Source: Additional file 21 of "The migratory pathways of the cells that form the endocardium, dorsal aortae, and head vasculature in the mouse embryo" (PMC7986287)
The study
The authors image fixed and live mouse embryos carrying fluorescent reporters for Tal1 or Flk1 to ask where the cells of the first embryonic blood vessels come from and how they reach their positions.

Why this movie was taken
It looks at the anterior region, to improve understanding of how the head vasculature forms. A live, untreated E7.75 embryo, homozygous for Tal1-cerulean, was cultured in rat serum and filmed by two-photon microscopy. Green: nuclear-localised cerulean made together with Tal1, marking Tal1-expressing cells. Grey: brightfield. Single panel; each frame merges a maximum projection of fluorescence (6 µm z-steps) with the sharpest brightfield plane. One stack every 10 min 45 s for 8 h; acquired field 760 × 760 µm; no clock or scale bar is visible in the two frames seen. "A" means anterior. Yellow circles (selected cells), arrows and text are author annotations.

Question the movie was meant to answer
How do Tal1-positive cells in the anterior region behave over time, including any movement or division, while the endocardium, dorsal aortae and head vasculature are forming?

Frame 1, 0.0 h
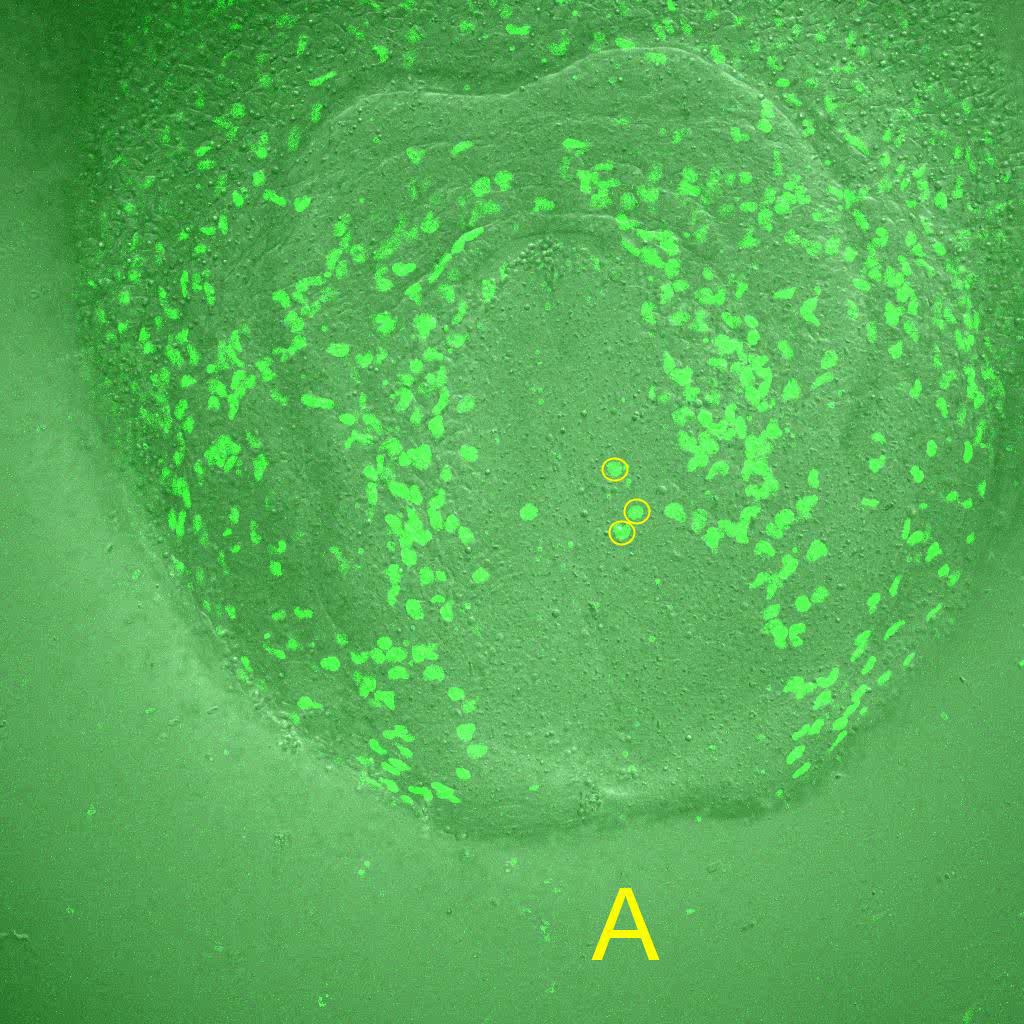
In this living E7.75 mouse embryo, mesoderm is supplying the cells of the first blood vessels. Tal1 is a transcription factor of early endothelial and blood progenitors, and cerulean made with it marks their nuclei, so position, movement and division can be followed, but not cell outlines or lumens. In mouse embryos generally, such angioblasts arise in mesoderm, migrate and assemble in place into endocardium, paired dorsal aortae and head vessels, before circulation is established. The movie tests how the anterior cells take up position: by migrating in, dividing locally, or newly switching on Tal1, which would look like cells appearing without a track.

We look at the embryo's anterior face, with the yolk sac beyond the arched margin and the distal tip of the egg cylinder at the opposite end. The Tal1-positive population is already broadly bilateral. Dense, irregular bands flank a nearly empty midline and meet scattered cells that cross it along the arch. In labelled fixed E8 embryos from the same study, the arch is endocardium and the paired inner bands are dorsal aortae, so precursors of both are probably in view, though position alone cannot assign fate. Many nuclei near the distal-lateral margins are elongated and roughly aligned, suggesting cells stretched along the tissue or migrating. More peripheral cells may belong to the yolk sac, since the projection merges depths. The three circled cells sit isolated near the midline, apart from the bands; whether they migrated there or began expressing Tal1 there cannot yet be known.

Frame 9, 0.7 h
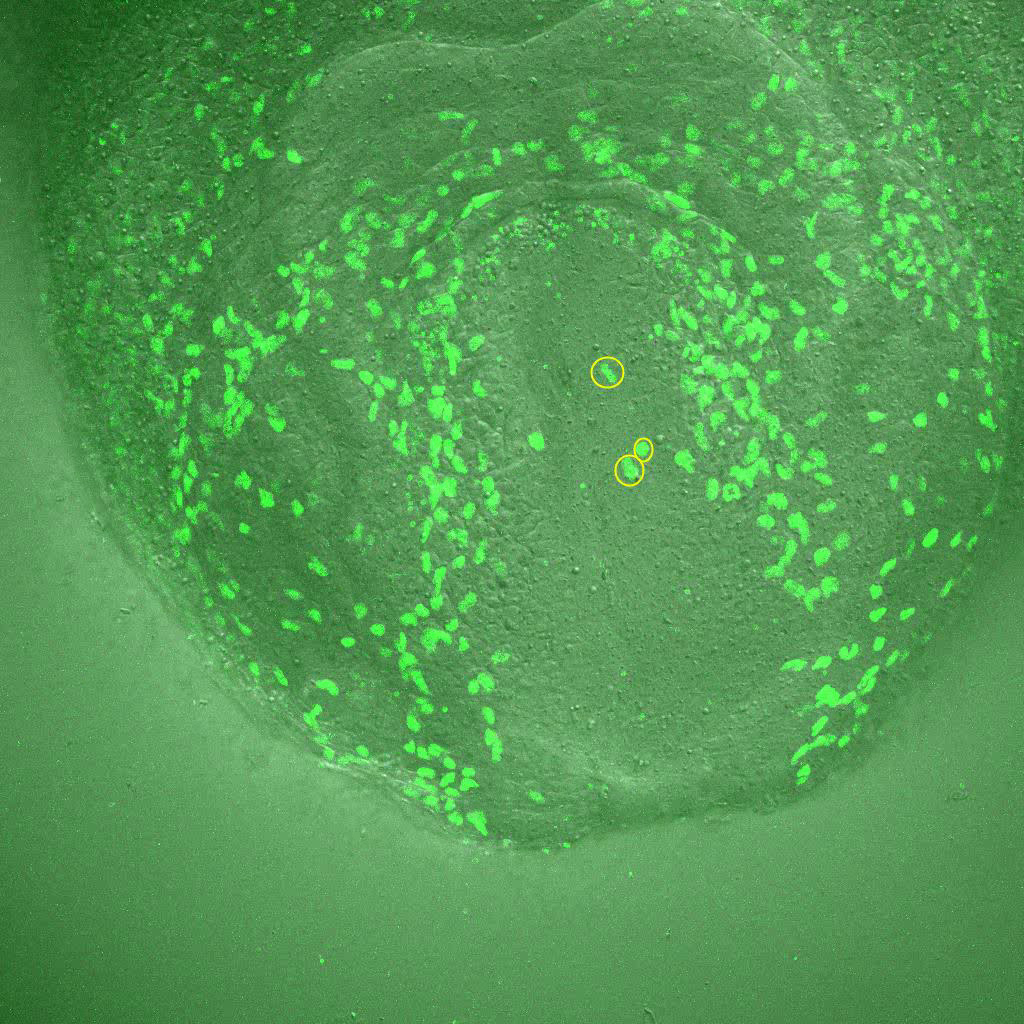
The upper circled Tal1-positive cell is separating from the other two, so these neighbours near the midline are not simply being carried together. The lower pair stays close, while the gap to the upper cell widens steadily from about 40 to 70 µm as that cell moves toward the anterior arch. Most of the remaining movement is shared: the pair, the uncircled midline cell and the tissue around them all shift anteriorly by about 40–50 µm, whereas tissue near the distal tip shifts only about 15 µm, as expected if the embryo is reshaping or turning. Around the three cells themselves the tissue shift differs by only about 5 µm, so stretch explains little of the new gap and active migration of the upper cell is likely.

The upper nucleus changes from rounded to a thin, oblique streak. It may be squeezing or tilting during movement, or condensing for mitosis; no daughters are visible, so division is not shown.

The lateral bands persist, and one now forms a narrower, more continuous file toward the distal tip. Its cells are probably beginning to align into a vessel cord, although axial tissue stretching could produce the same pattern.

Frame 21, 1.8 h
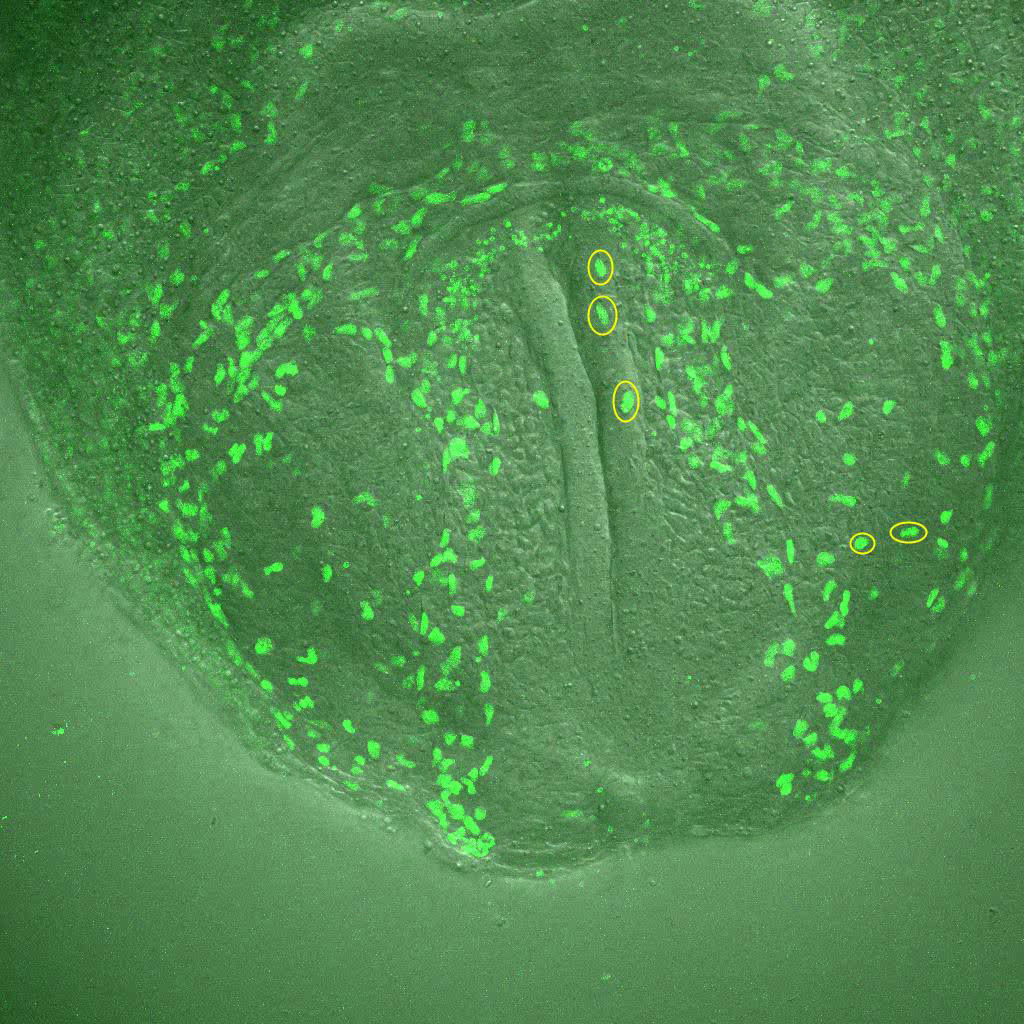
Two Tal1-positive midline cells are now migrating individually, and elsewhere the population is growing by division. All three circled cells advance toward the anterior arch, the prospective endocardium, but the tight pair has split. One member travels about 100 µm, closing on the leader, which covers nearly 80 µm; the surrounding midline tissue shifts only about 45 µm, so both clearly outpace it. The other member covers about 50 µm, little more than the tissue carries it, and the uncircled cell across the midline only about 30 µm. Smooth tissue stretch would hardly widen one gap while shrinking the next, so this strengthens the case for active migration of the two. The leader remains one nucleus, so its earlier streak was probably squeezing or tilting, not mitosis.

Between one inner band and the embryo's lateral edge, a newly circled nucleus becomes two adjacent nuclei within one imaging interval, at about 1.4 h; they then separate to about 35 µm. This is most likely division with daughters dispersing, showing that progenitors multiply while still mobile.

The band beside the migrating cells thins, with more spindle-shaped nuclei along its length, consistent with cord alignment. A midline furrow also emerges, probably axial folding, though focal-plane choice may exaggerate it.

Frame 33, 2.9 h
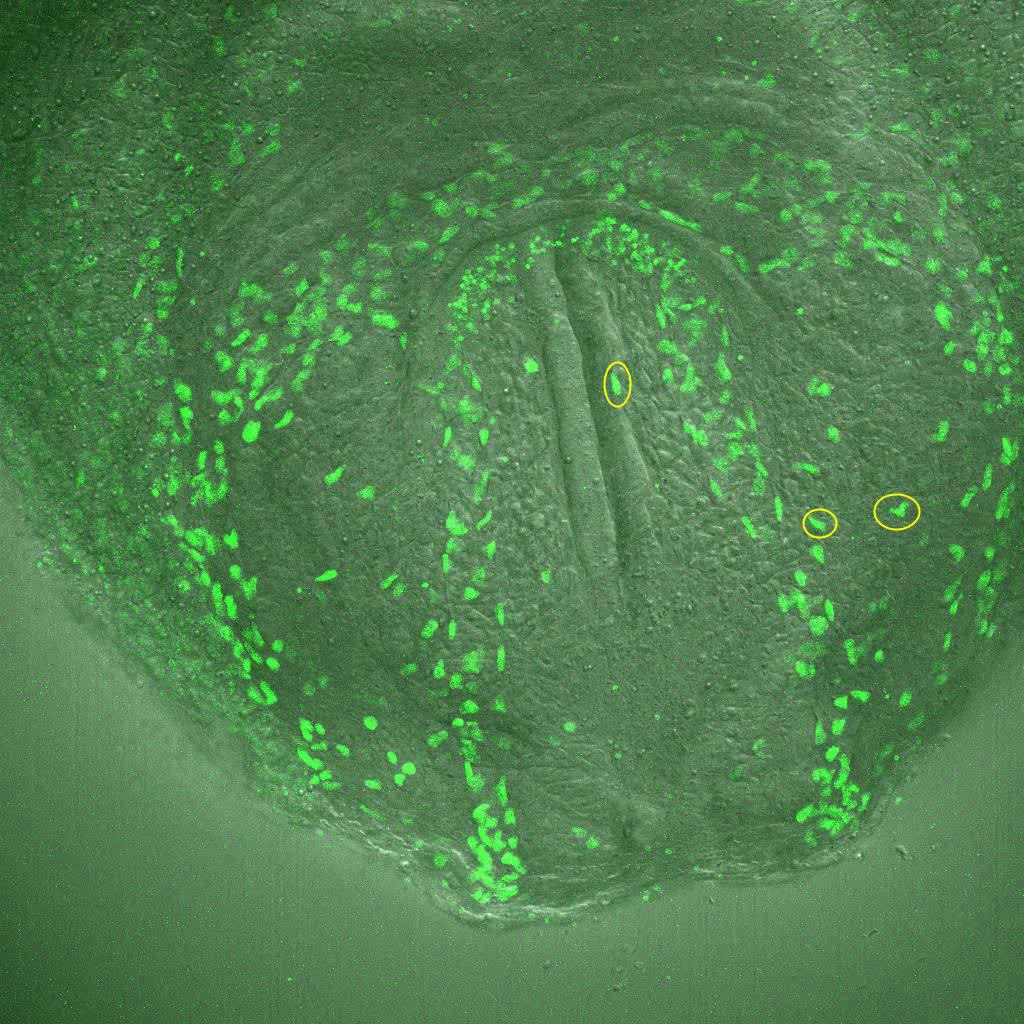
At least one sister cell now appears to join a forming vessel cord. After the division, the inner daughter moves about 30 µm toward the inner band, the prospective aorta, quickest early on, then slows as it comes into line with the file and occupies a sparse stretch. Its sister moves much less, so the gap grows to nearly 60 µm. Sisters can thus take different paths, and recruitment from the side probably helps fill the cord.

The two leading midline cells close on the anterior arch, where each dims and is lost in turn among small, crowded spots that have lined its inner side since the start. They may have joined the prospective endocardium there, but fading or fragmentation is possible, because many spots are smaller than ordinary nuclei. The third cell shifts only about 15 µm while the tissue and the uncircled midline cell move about 25–30 µm, so it no longer advances relative to its surroundings.

The inner bands become longer and sparser, with compact distal ends: their anterior halves shift anteriorly and their distal halves distally, each by about 20 µm, together with the tissue. Axial extension therefore accounts for much of the thinning, beside any cord alignment. A few isolated, at first faint nuclei now appear between the bands near the distal tip, either newly expressing Tal1 or moving into view.

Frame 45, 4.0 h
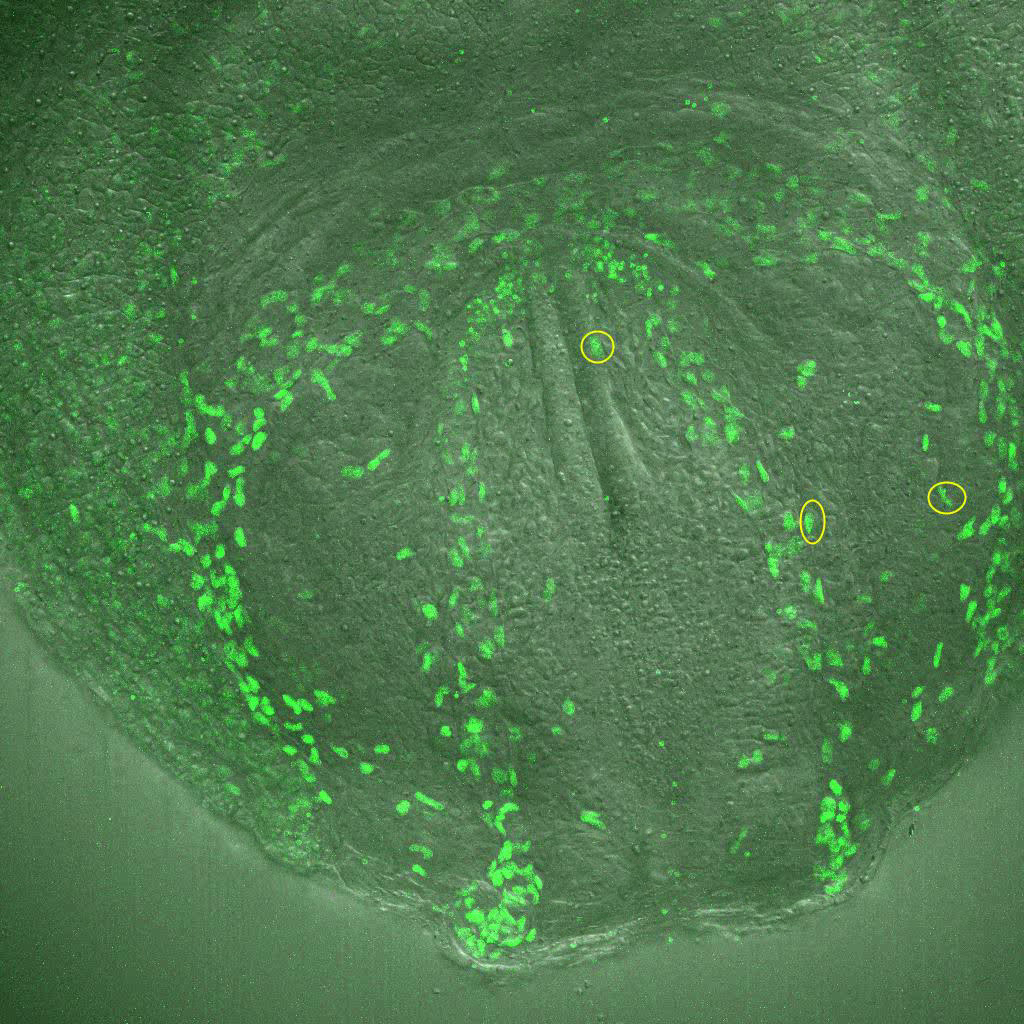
The sister cells are now settling on different sides. The inner daughter stays with the file and its nucleus turns from oblique to lengthwise, as expected of a cell incorporating into a vessel cord. The outer daughter, which had barely moved, now travels steadily about 35 µm toward the outer band, the lateral limb of the prospective endocardial crescent, widening the gap to about 100 µm. One division has thus probably supplied two separate vessel territories, although the outer cell has not yet arrived.

At the distal tip, one inner band's compact end becomes a rounder, more crowded knot, with nuclei ringing a darker centre. The cord may be curving around the tip, so that it is seen partly end-on, or forming a loop, but nuclei alone cannot show a lumen. Elongated cells span the space between this end and the outer band, perhaps beginning a link.

The circled midline cell and its uncircled neighbour shift together by about 30 µm, supporting passive transport of both by tissue movement.

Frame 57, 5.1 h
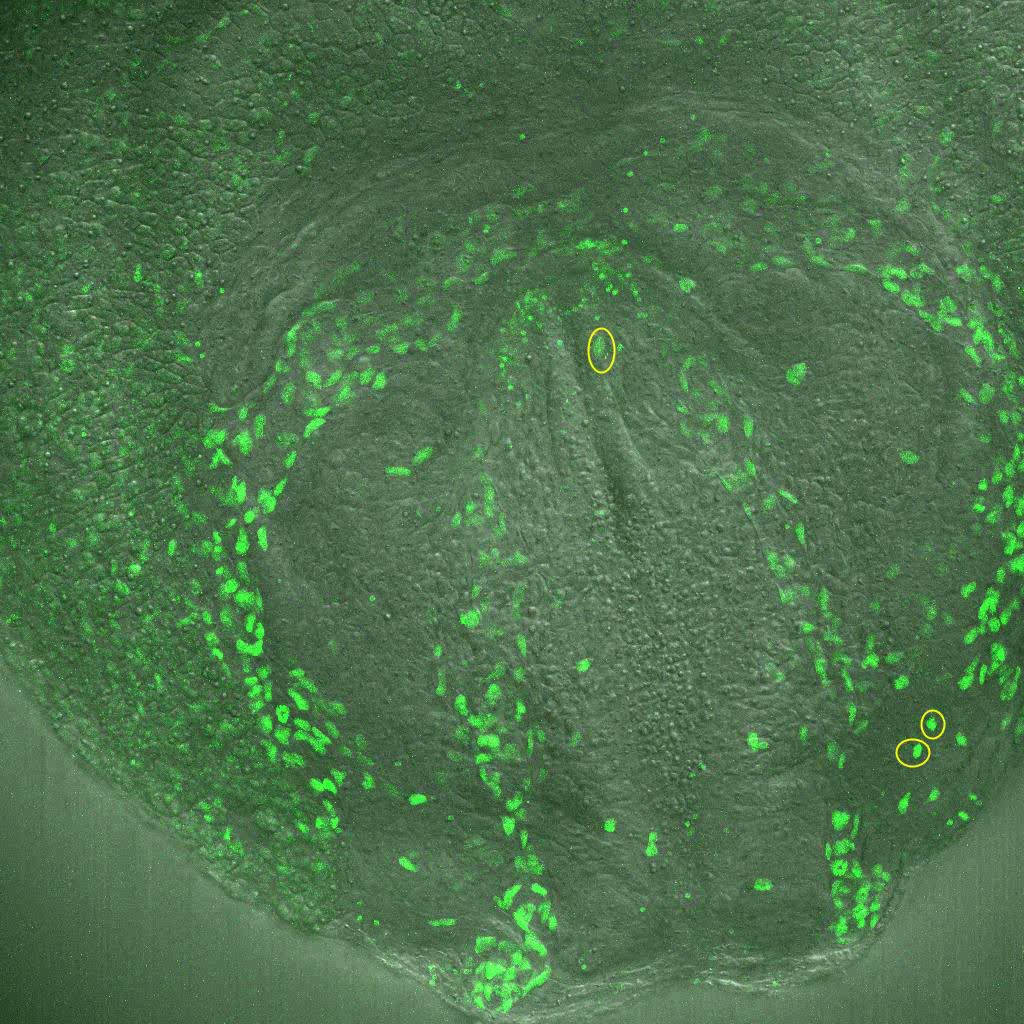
Progenitors in the gap between inner and outer bands are multiplying again, while earlier-born cells settle. A newly circled cell, nearer the distal tip than the first divider, stays single and then becomes two touching nuclei within one imaging interval, at about 4.9 h. These separate to about 25 µm, so this is probably a second division by a cell not yet in a vessel. The earlier outer daughter moves about 20 µm, then halts at the inner edge of the outer band, probably incorporating there. Its sister holds its place in the inner file for as long as it is marked, to about 4.4 h.

The knot at one inner band's end keeps its ring-like arrangement, and a second ring lies just behind it, as the distal tip extends. The opposite end broadens and hooks outward. Both cords may therefore be bending around the tip, though rings of nuclei still do not prove a lumen.

The circled midline cell barely moves and its nucleus lengthens along the axis, while its uncircled neighbour fades among the small spots within the first half hour. Beneath the arch, whole nuclei become scarce but the small spots persist. Fragmentation or death is therefore plausible there, although sinking out of focus could also hide intact nuclei.

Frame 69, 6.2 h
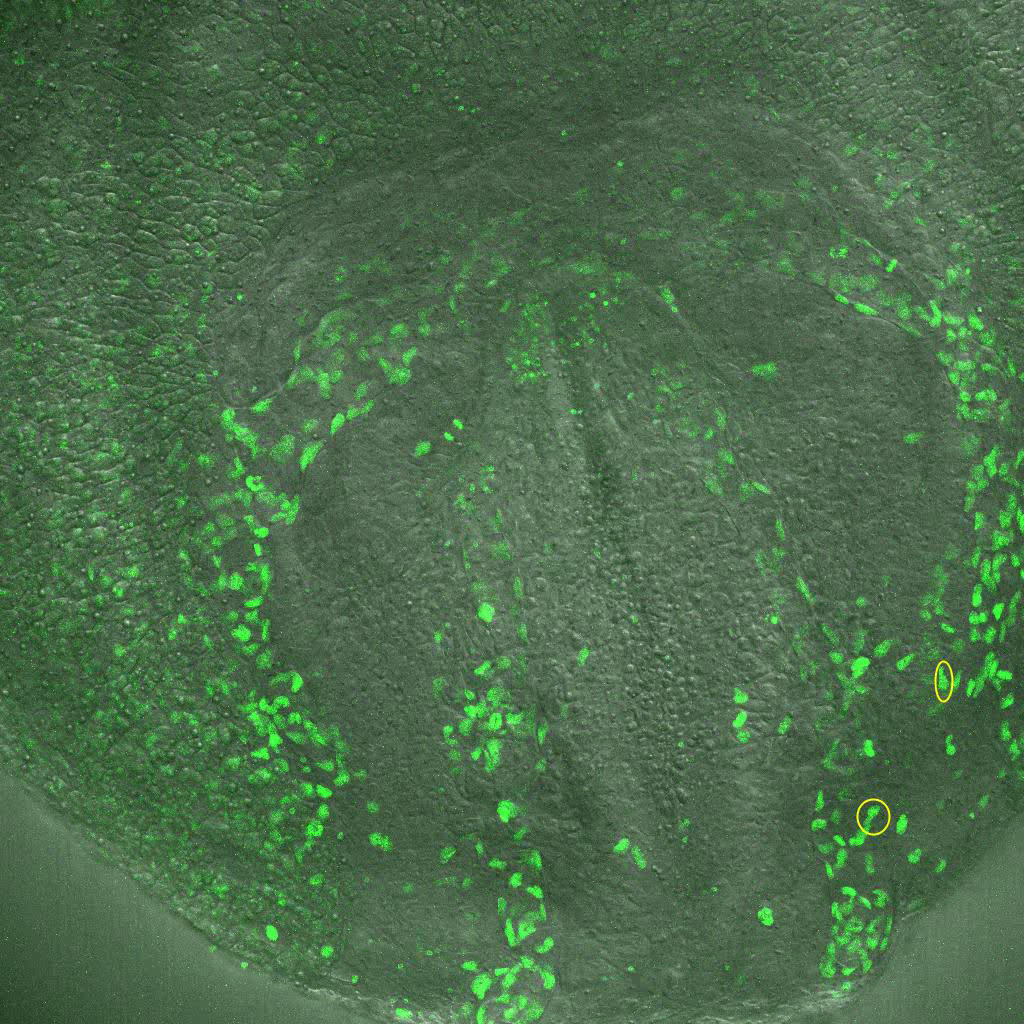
The second sister pair now disperses toward opposite vessel territories, repeating the first pair's pattern. The inner daughter moves steadily by about 55 µm toward the distal part of the inner band and reaches its lateral edge. The outer daughter travels about 30 µm anteriorly alongside the outer band, slows over the last half hour and lies lengthwise just short of it. Their gap grows from about 25 to 110 µm, so cells born between the bands probably feed both.

In the opposite gap, two neighbouring nuclei each show mitosis-like changes. One rounds up and splits into two halves at about 5.6 h, yet shows a single outline again by 6.0 h, so a completed division is not shown. Its partner then condenses into a ring and gives two compact bars, as in late mitosis.

The opposite outer band loosens from a compact file into strands of nuclei around cell-poor spaces, probably an early plexus. The inner bands' distal ends keep their ring-like knots.

The last circled midline cell dims and is no longer recognisable as an intact nucleus among small spots. Together with the earlier losses, this favours fragmentation over joining a vessel, though loss of Tal1 expression remains possible.

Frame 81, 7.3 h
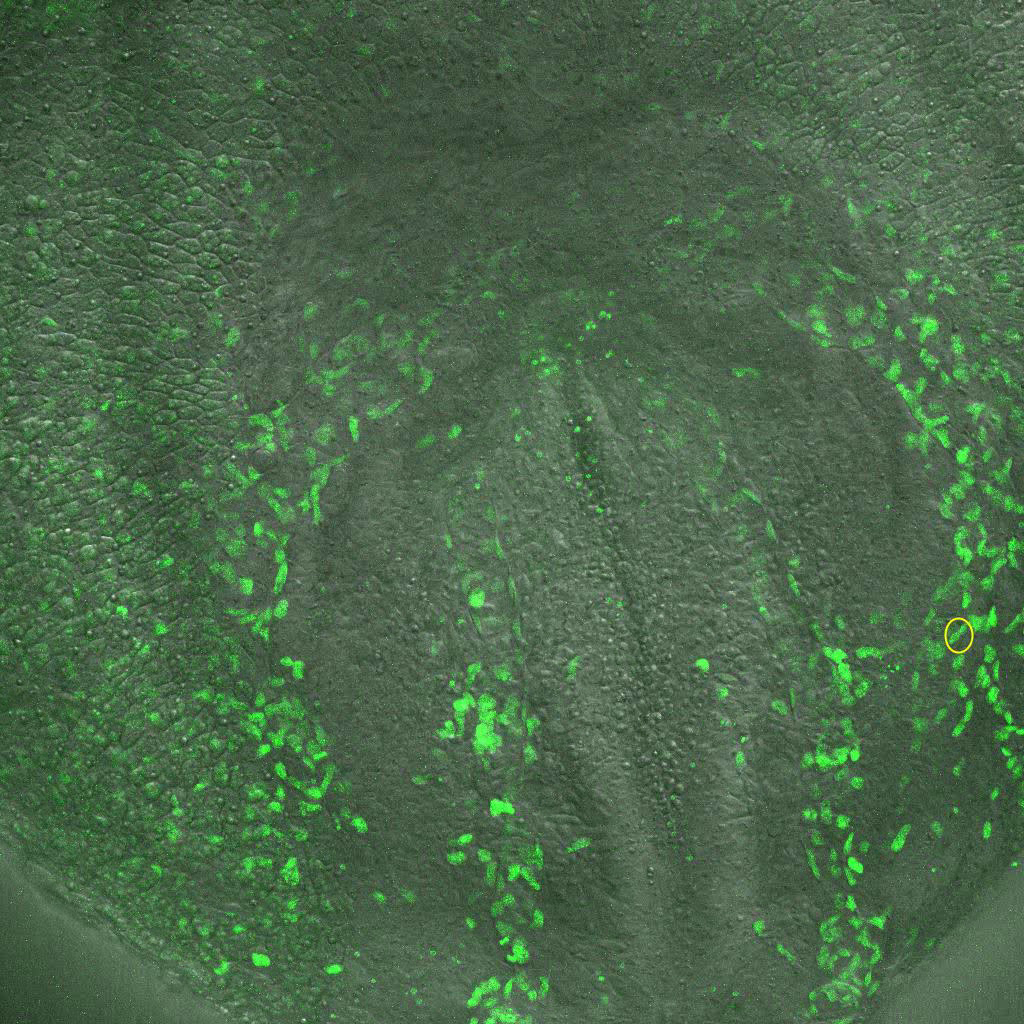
The second sister pair now completes its split: one daughter enters the inner vessel cord and the other the outer, repeating the first pair's outcome. The inner daughter moves about 20 µm into the inner band and its nucleus turns lengthwise. The outer daughter creeps and then advances faster, covering about 35 µm in all, mostly anteriorly. Its nucleus swings obliquely until it abuts outer-band nuclei, so its earlier slowing was a pause, not arrival.

That outer band also loosens from a compact file into end-to-end chains around cell-poor spaces, as its counterpart did earlier. At the distal end of the neighbouring inner band, nuclei spread by about 6.7 h into an oval ring around a clear centre nearly 40 µm wide. Both sides are probably remodelling cords into a plexus or tubes, although nuclei cannot show lumens.

Division continues unevenly. An isolated nucleus between the inner bands near the distal tip becomes two at about 6.4 h, and these drift apart. In the opposite gap the two late-mitotic bars instead close up into a single outline, through overlap in depth or failed separation.

Not every progenitor survives. Between the bands, a nucleus rounds up, then breaks within about 20 minutes into a cluster of scattering spots, most likely apoptosis. This strengthens the reading of the midline spots as dead cells' remnants; similar spots now extend along the midline furrow.

